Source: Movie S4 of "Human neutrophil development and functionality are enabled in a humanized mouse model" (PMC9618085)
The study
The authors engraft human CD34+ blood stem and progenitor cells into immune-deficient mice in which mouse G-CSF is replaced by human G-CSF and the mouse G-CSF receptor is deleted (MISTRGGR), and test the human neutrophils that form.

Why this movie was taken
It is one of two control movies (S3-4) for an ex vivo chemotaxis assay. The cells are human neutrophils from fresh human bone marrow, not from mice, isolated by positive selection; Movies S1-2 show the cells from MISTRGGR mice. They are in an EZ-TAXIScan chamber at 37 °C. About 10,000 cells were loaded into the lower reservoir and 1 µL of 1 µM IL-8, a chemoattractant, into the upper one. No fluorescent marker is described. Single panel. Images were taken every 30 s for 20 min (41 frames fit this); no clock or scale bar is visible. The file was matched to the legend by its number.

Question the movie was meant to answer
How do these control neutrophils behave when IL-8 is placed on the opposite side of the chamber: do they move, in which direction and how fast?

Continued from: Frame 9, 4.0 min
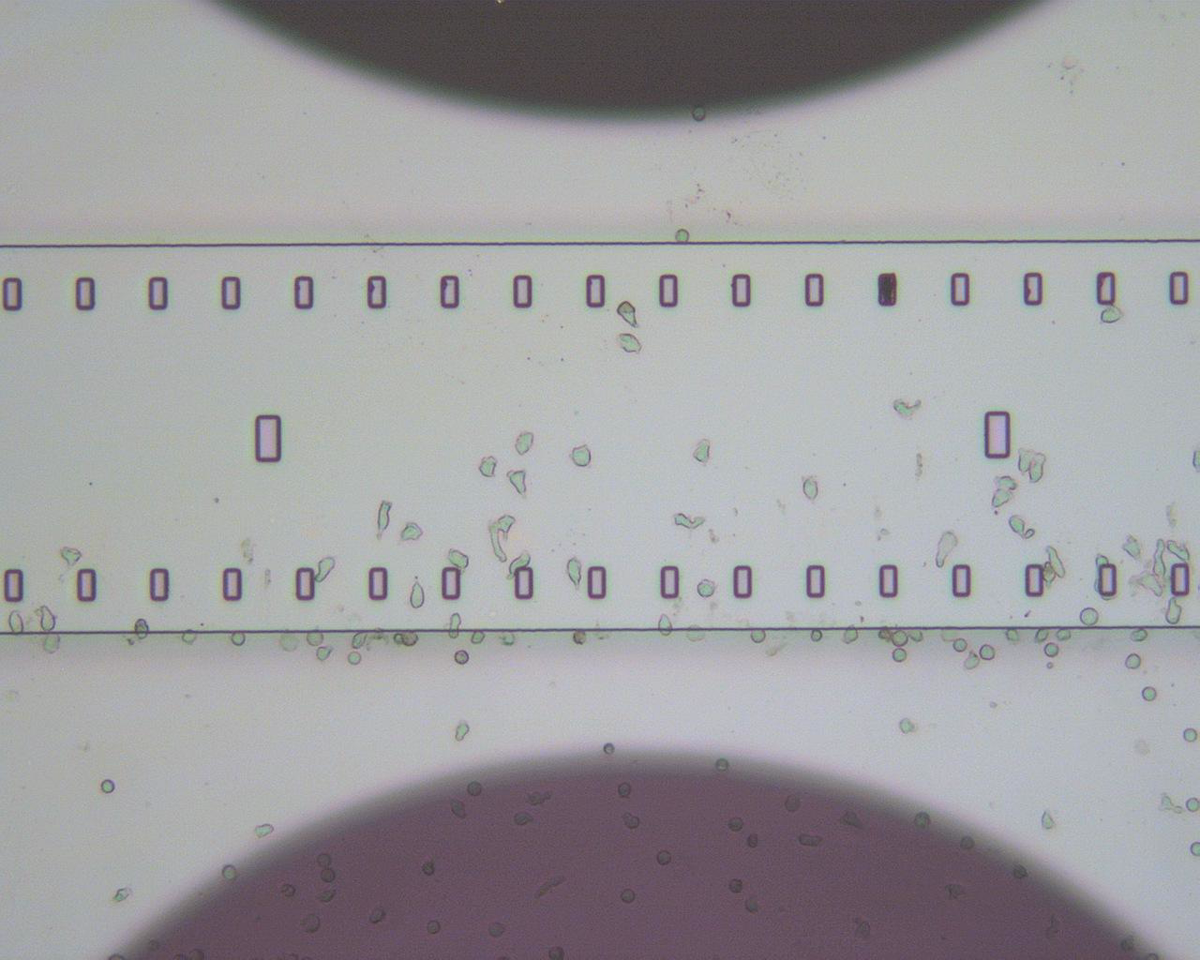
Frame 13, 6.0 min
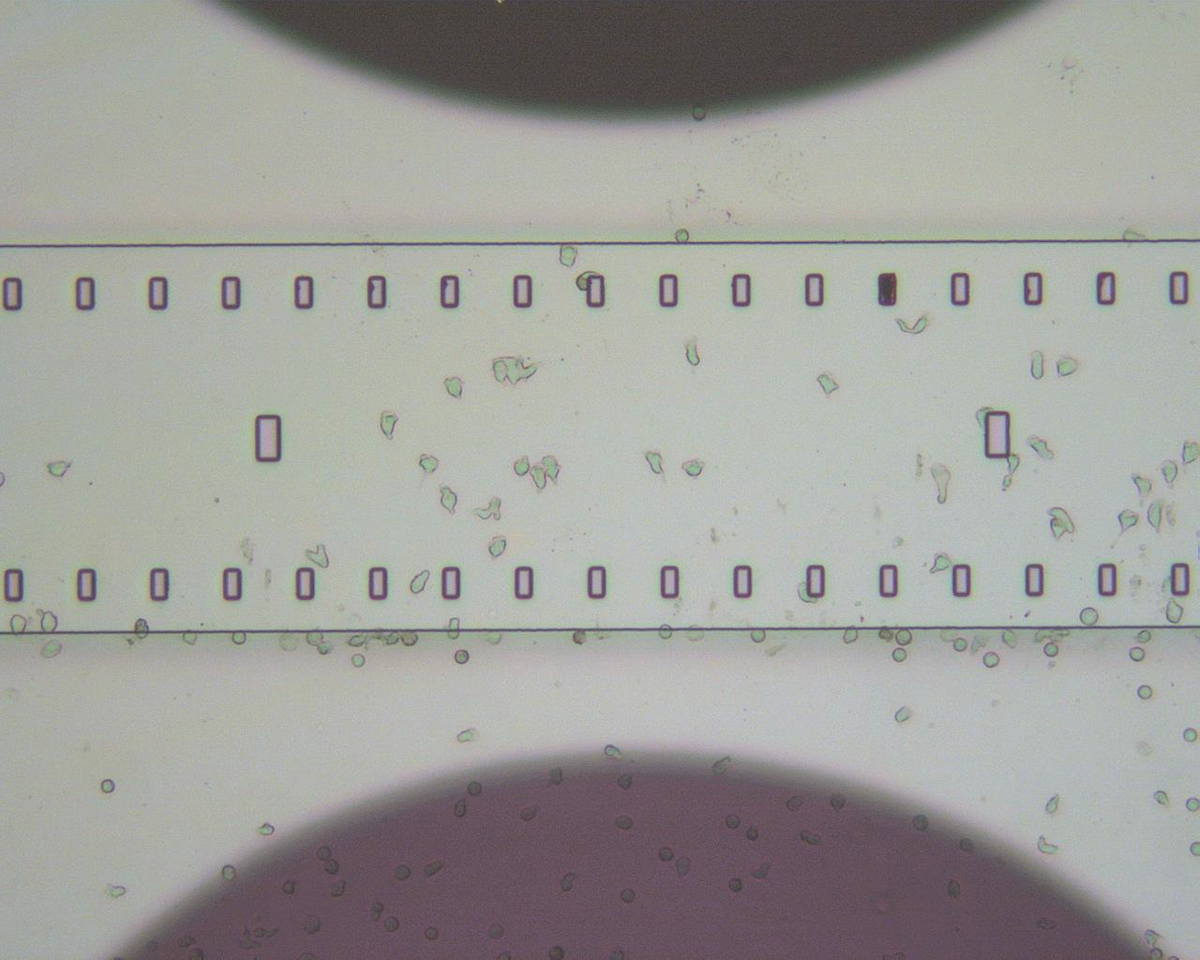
The first neutrophil has now completed the crossing: the leader that had touched a far post crawled past it and sits at or just beyond the IL-8 edge, after about 53 µm in two minutes. Two others met another far post. The darker front cell lingered against it, gaining only about 20 µm, while its follower passed beside it and gained about 60 µm, so the post is probably an adhesive or mechanical obstacle rather than a place where IL-8 guidance fails.

On the open terrace, followed cells made roughly 20 to 40 µm/min. One formed two arms toward IL-8, then elongated along a single axis, as expected when competing Rac-driven fronts resolve into one. Three cells converged into a touching cluster yet still climbed at about 30 µm/min; this could be chance or LTB4 signalling.

A few late recruits are passing the first posts, but many cells at the starting edge remain round and unmoved.

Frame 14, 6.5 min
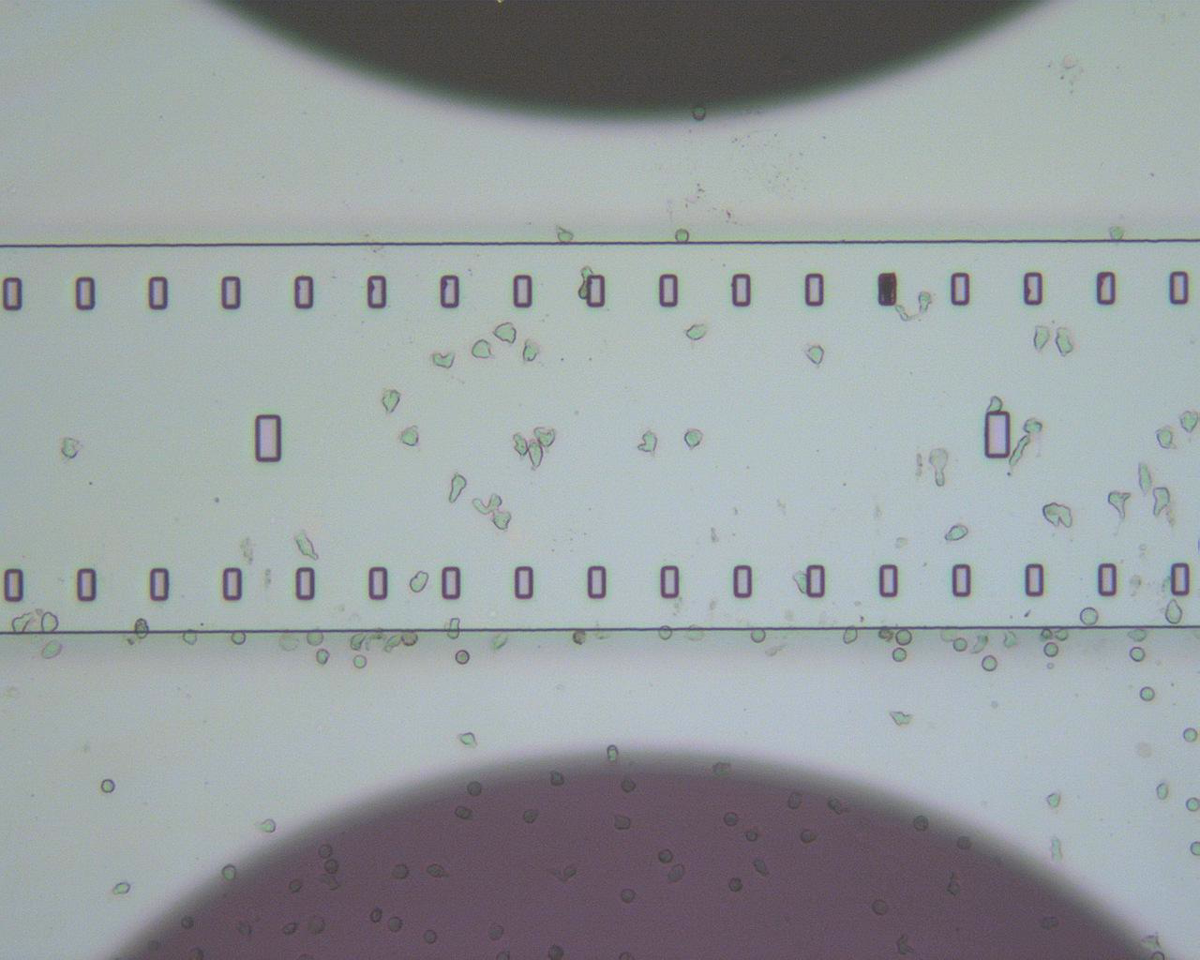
A second neutrophil has now crossed the IL-8 edge: the follower that slipped past the lingering cell gained about 14 µm and sits just outside the terrace. The first cell to finish moved about 11 µm mostly sideways, perhaps because the gradient is weaker beyond the gap, though one interval is thin evidence. The lingering cell stretched along its post without leaving it, so adhesion or confinement still probably outweighs its guidance.

On the open terrace, most followed cells gained 14 to 22 µm. A leading clump separated into individual climbers while the touching trio behind advanced about 16 µm together, so these contacts look loose and reversible. Slower cells include two that overlap, the one thinly spread and the other small and dark, which together gained only about 6 µm, and a pale one with a broad front and long tail that gained about 11 µm. Strong adhesion or slow myosin-driven rear retraction could limit the pale cell, and the overlapping pair may also hinder each other.

Round cells at the starting edge stay put, and cells behind it mostly change shape almost in place.

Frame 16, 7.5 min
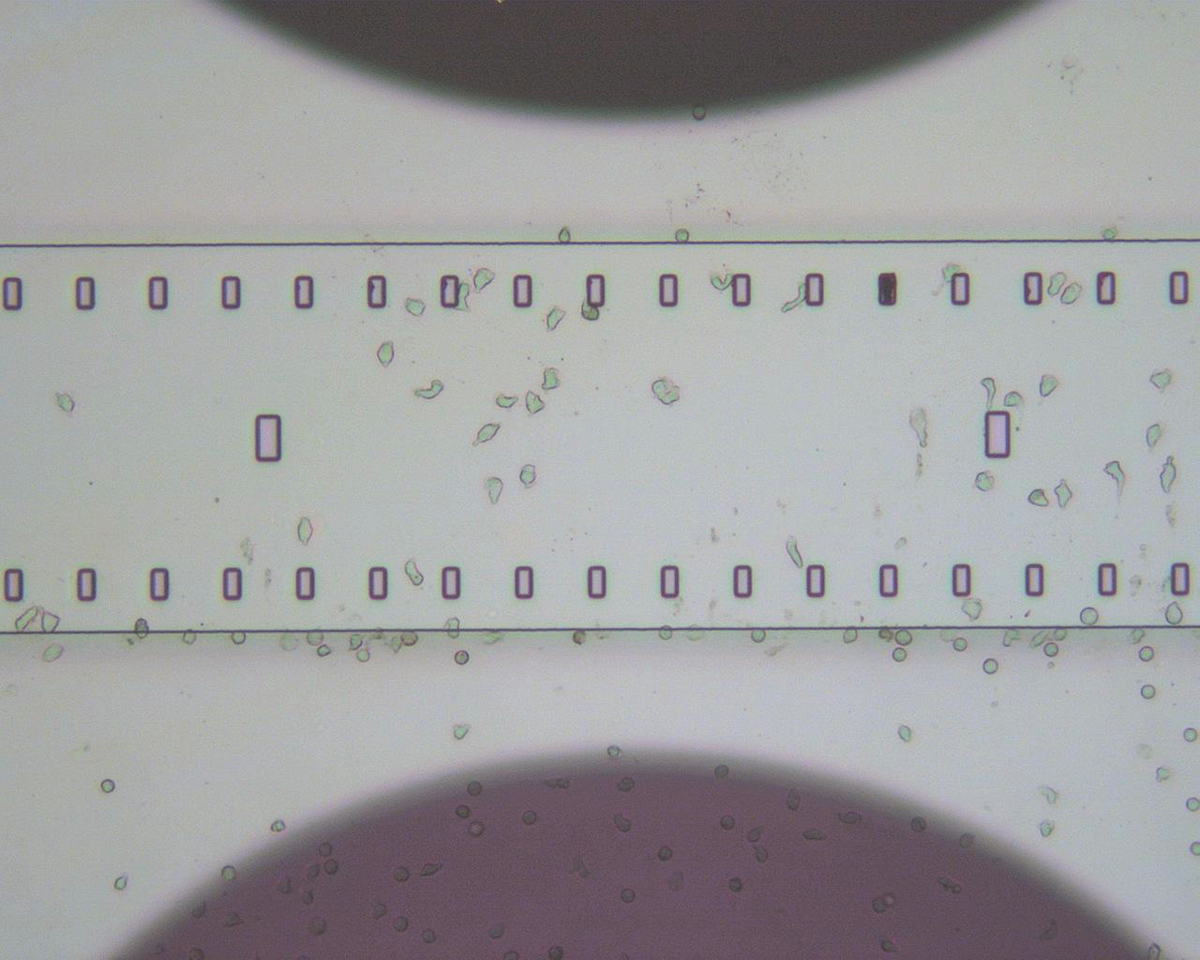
A broad second wave of neutrophils has reached the far posts, about seven level with that row, without slowing: most followed cells gained about 28 to 37 µm in this minute. Nearing the IL-8 source therefore has not visibly saturated their sensing. The two that finished have moved 6 µm or less since, consistent with a weak gradient beyond the gap.

Rear release is visible in one leader: its tail stretched, then shortened as the body advanced to a far post, probably through myosin contraction freeing the uropod. The lingering cell instead slipped back to its post's base and became compact, so it has lost ground, perhaps because its front collapsed.

Contacts remain loose: the trio spread apart while climbing, two separate climbers converged at full pace, and the slow overlapping pair has come apart into two cells.

One late recruit cleared the first posts, gaining about 21 µm, but many round cells at the starting edge remain still.

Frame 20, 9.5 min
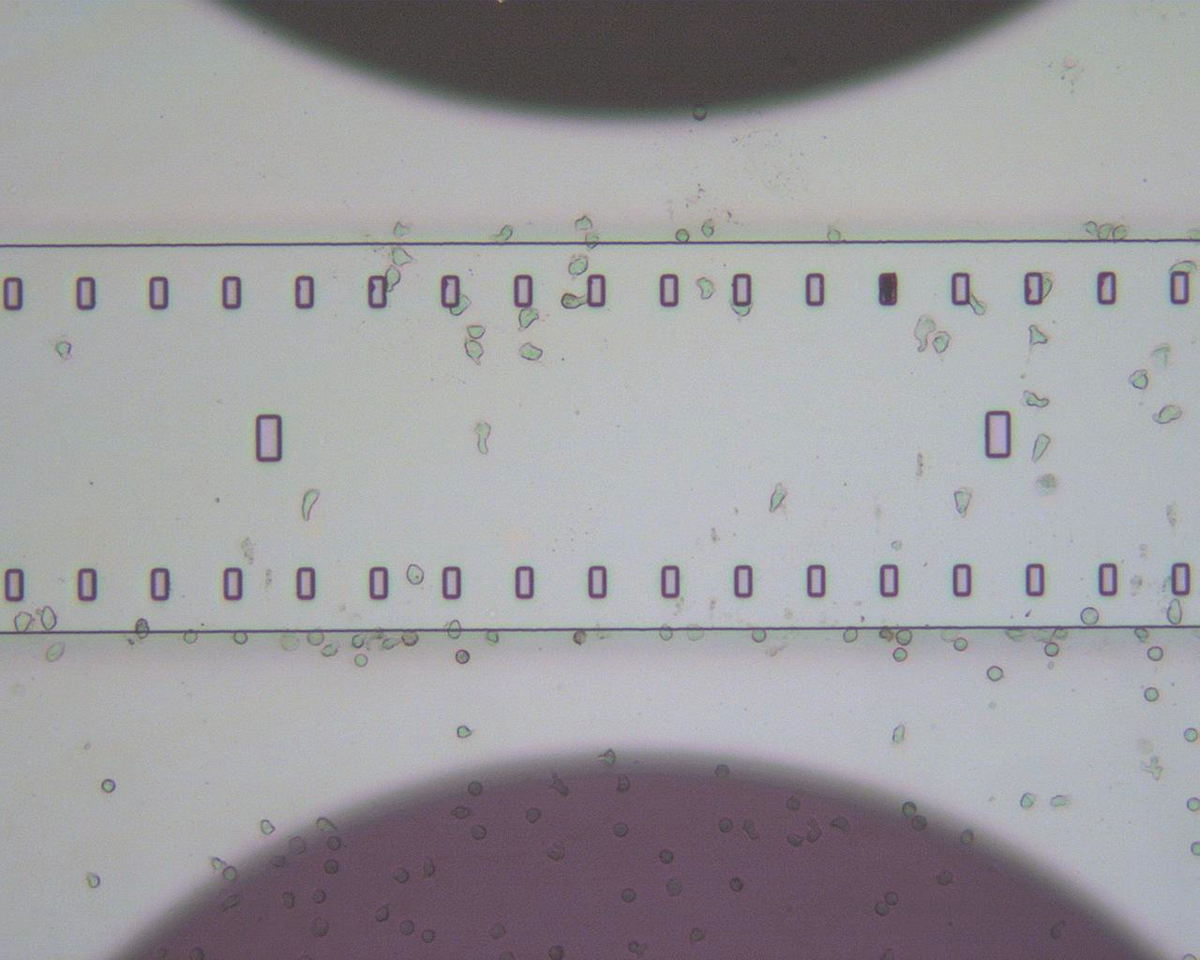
The second wave is now completing the crossing: about nine neutrophils sit at or just beyond the IL-8 edge, up from two, not counting the round cell there from the start. They collect there instead of crawling on toward the reservoir, again consistent with weak guidance beyond the gap.

The lingering cell is turning its polarity away from the IL-8 side. Its dark body has pulled about 17 µm off the post, mostly sideways, and stays tied to the post by a narrow tail. A new actin front is probably pulling on that side while adhesion holds the old end as a stretched uropod.

Pace differs widely between cells. A late recruit climbed about 73 µm in two minutes, and the pale, long-tailed cell made about 31 µm/min, so its earlier slowness was temporary. Several others managed only 9 to 18 µm/min, and one rounded up among the first posts without advancing.

Progress can also reverse. One cell stretched past a far post almost to the edge, then fell back below it, probably because its front lost adhesion while its rear held. Another climber dragged a thin strand whose tip followed it, supporting gradual uropod release. Many cells at the starting edge remain round, so recruitment is slowing.

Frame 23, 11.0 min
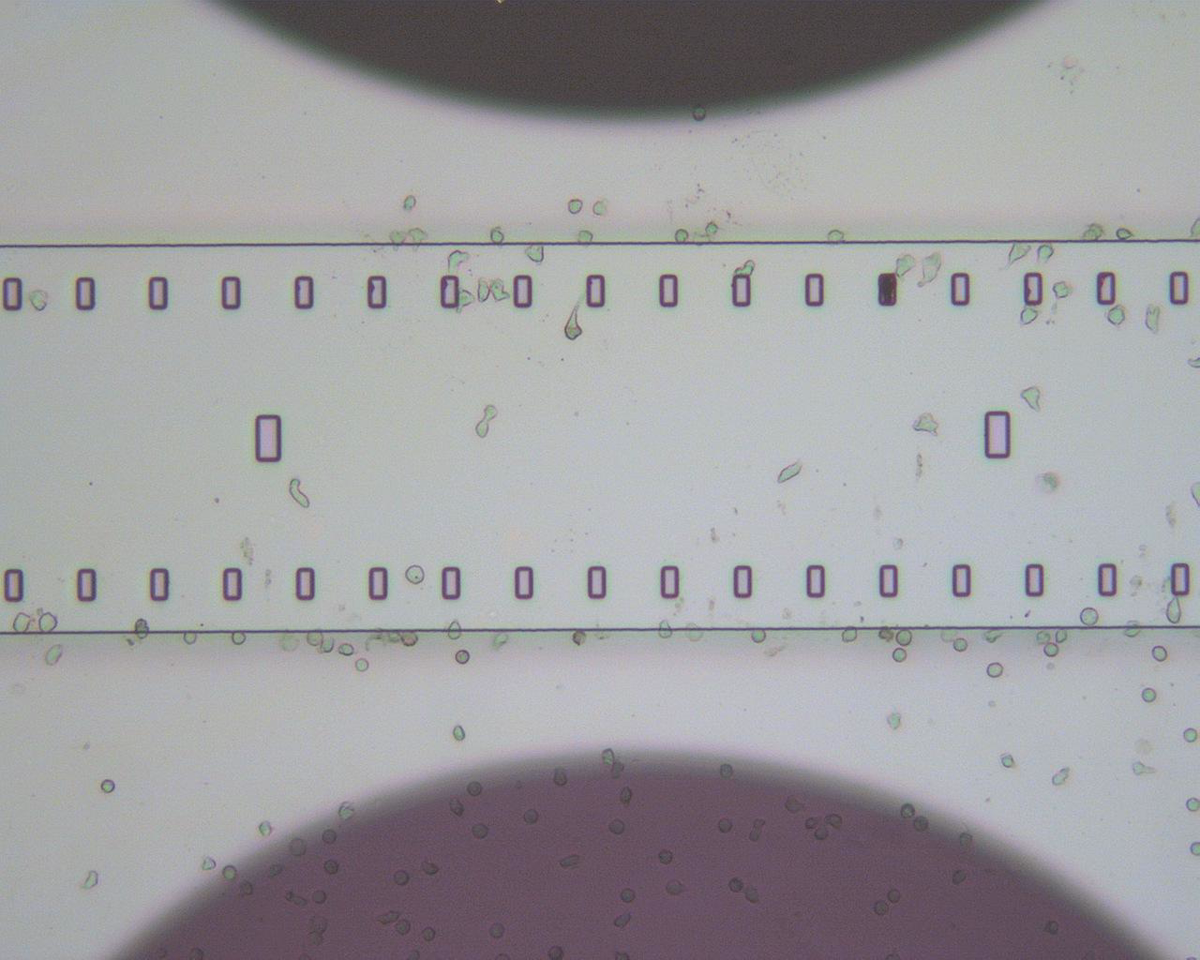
The migration is tapering off: neutrophils already on the terrace keep finishing the crossing, but I see no new recruit clearing the first posts, where a round cell remains still. About a dozen migrants now lie beyond the IL-8 edge, up from about nine. Several have rounded up and a few have drifted 15 to 20 µm further, so the stop there is a slowing rather than a strict arrest, as expected if guidance weakens.

Pace still depends on the cell. Followed climbers made roughly 22 to 37 µm/min, including a touching pair that passed a far post together. Two isolated stragglers gained only about 6 and 11 µm in 1.5 minutes, while bending or changing outline, so they remain motile but perhaps rebuild fronts too often to progress.

The lingering cell has now backed about 20 µm down the gradient, its dark body tethered toward its post by a thin strand. Adhesion probably holds that end while its polarity has reversed or its front has collapsed.

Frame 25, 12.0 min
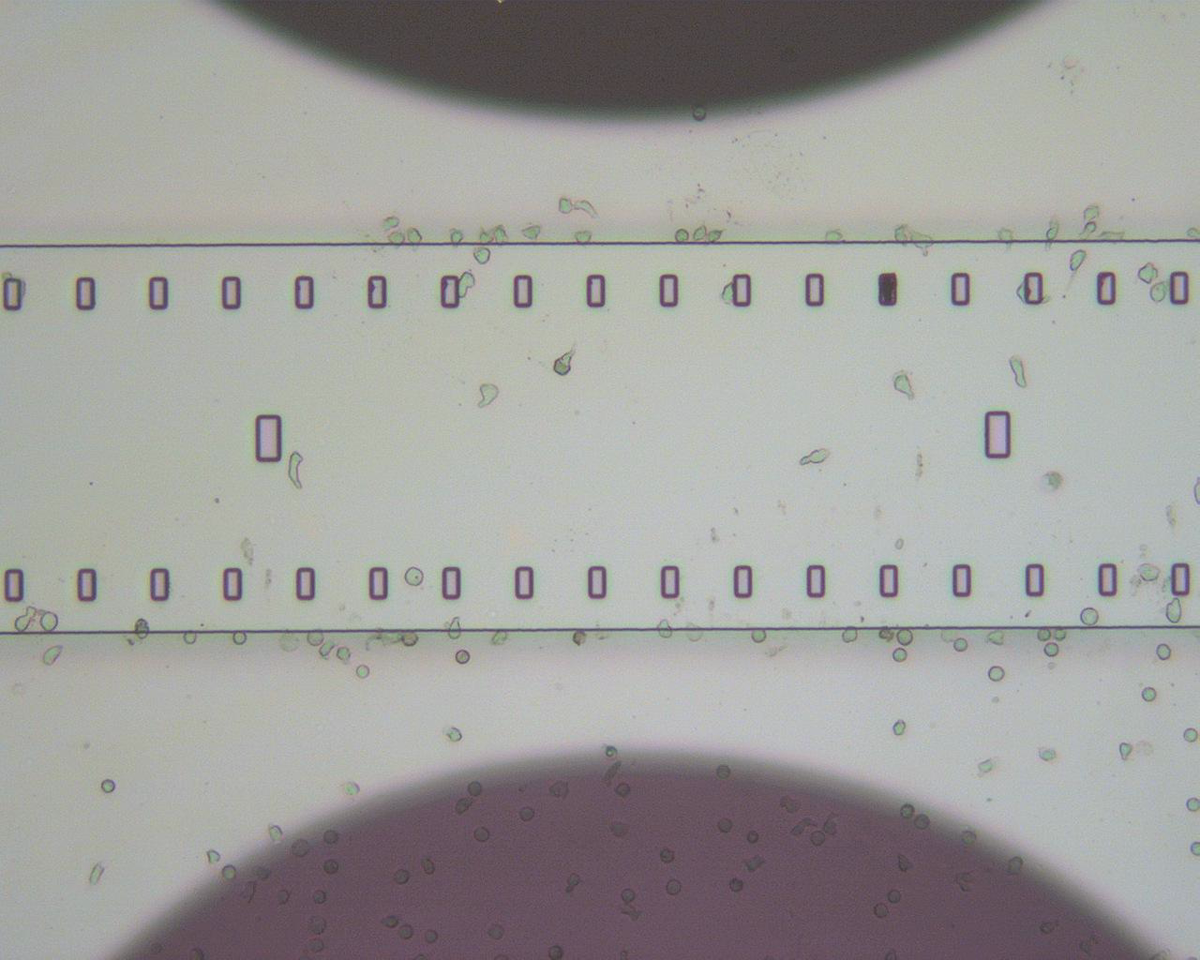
A further batch of neutrophils is finishing the climb: about twenty now sit at or beyond the IL-8 edge, up from about a dozen, leaving the far-post row much emptier. Most stay close to the edge, so guidance there still looks weak.

The lingering cell has broken free. It left its post and moved about 24 µm away from the IL-8 side at an even pace, similar to many climbers, with its short tail trailing toward the IL-8 side. That favours true polarity reversal over a collapsed front, with a new actin front probably pulling the body and myosin retracting the old end. What turned it is unknown. In other microfluidic assays some human neutrophils migrate away from IL-8, and receptor desensitization is one proposed route (PMC8653704); contact with the post could equally have turned it.

Recruitment has not ended: a thinly spread cell at the starting edge climbed about 37 µm to the first posts. On the open terrace, followed cells gained roughly 11 to 27 µm. The slowest went mostly sideways, while a former straggler gained about 15 µm, so its slowness was temporary. Many round cells at the starting edge remain still.

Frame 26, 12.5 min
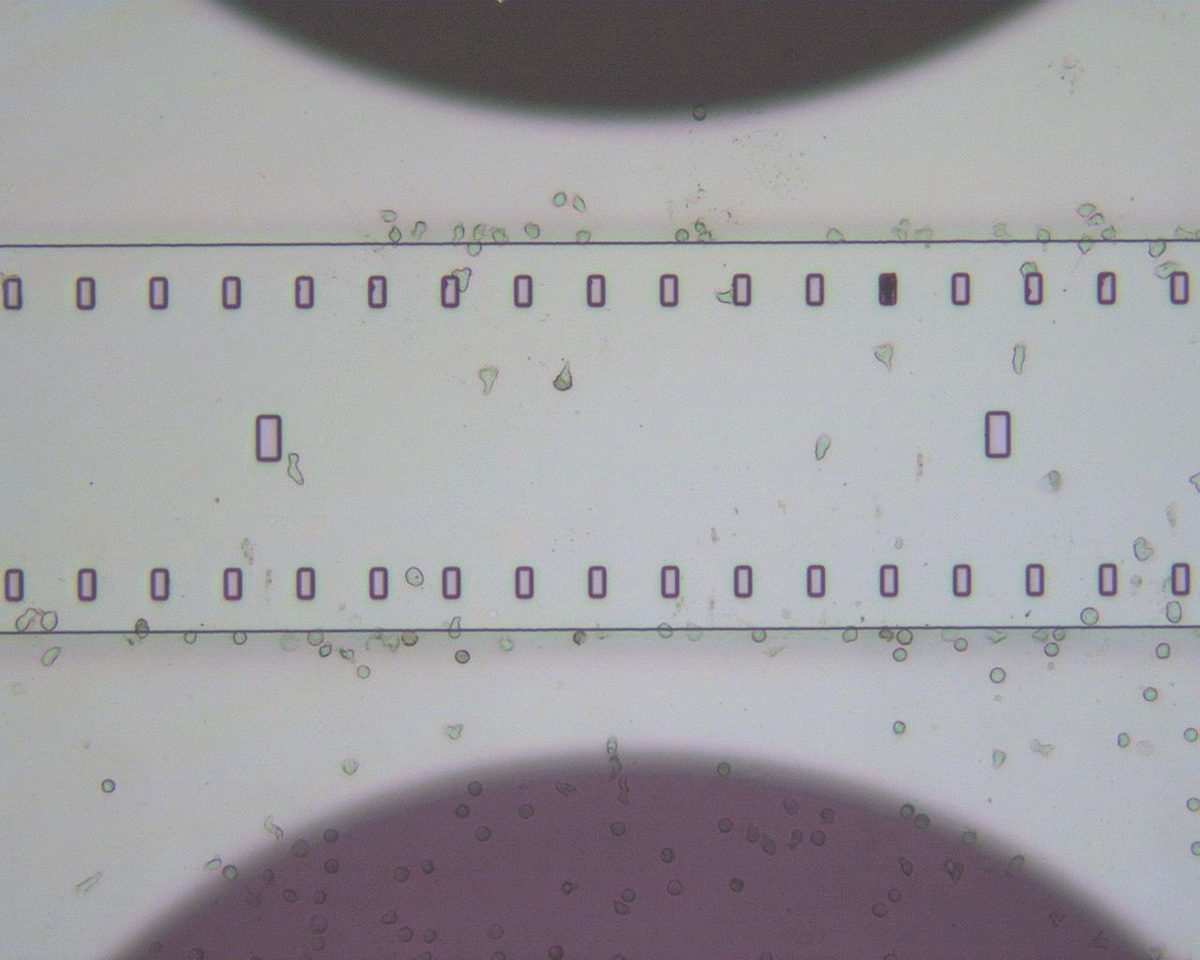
The neutrophils still on the terrace keep climbing, but unevenly, and steering accounts for much of the difference. Over this half-minute, one cell gained about 19 µm toward IL-8 while veering sideways, and two others gained about 10 µm each. The cell that had lain crosswise swung to align with the gradient but climbed only about 6 µm, so it probably spent the interval rebuilding its actin front. Another, near a mid-terrace post, changed shape almost in place. Near the far edge, a few more climbed 12 to 18 µm past or beside their posts.

The lingering cell moved another 8 µm or so away from IL-8, its tail still trailing toward the source. Its slower pace leaves reversed polarity intact.

Recruitment continues at a trickle: a spread cell cleared the first posts, gaining about 17 µm. At the starting edge, one of two adjacent round cells flattened into an angular shape without entering the gap, so at least some of these round cells can still respond late.

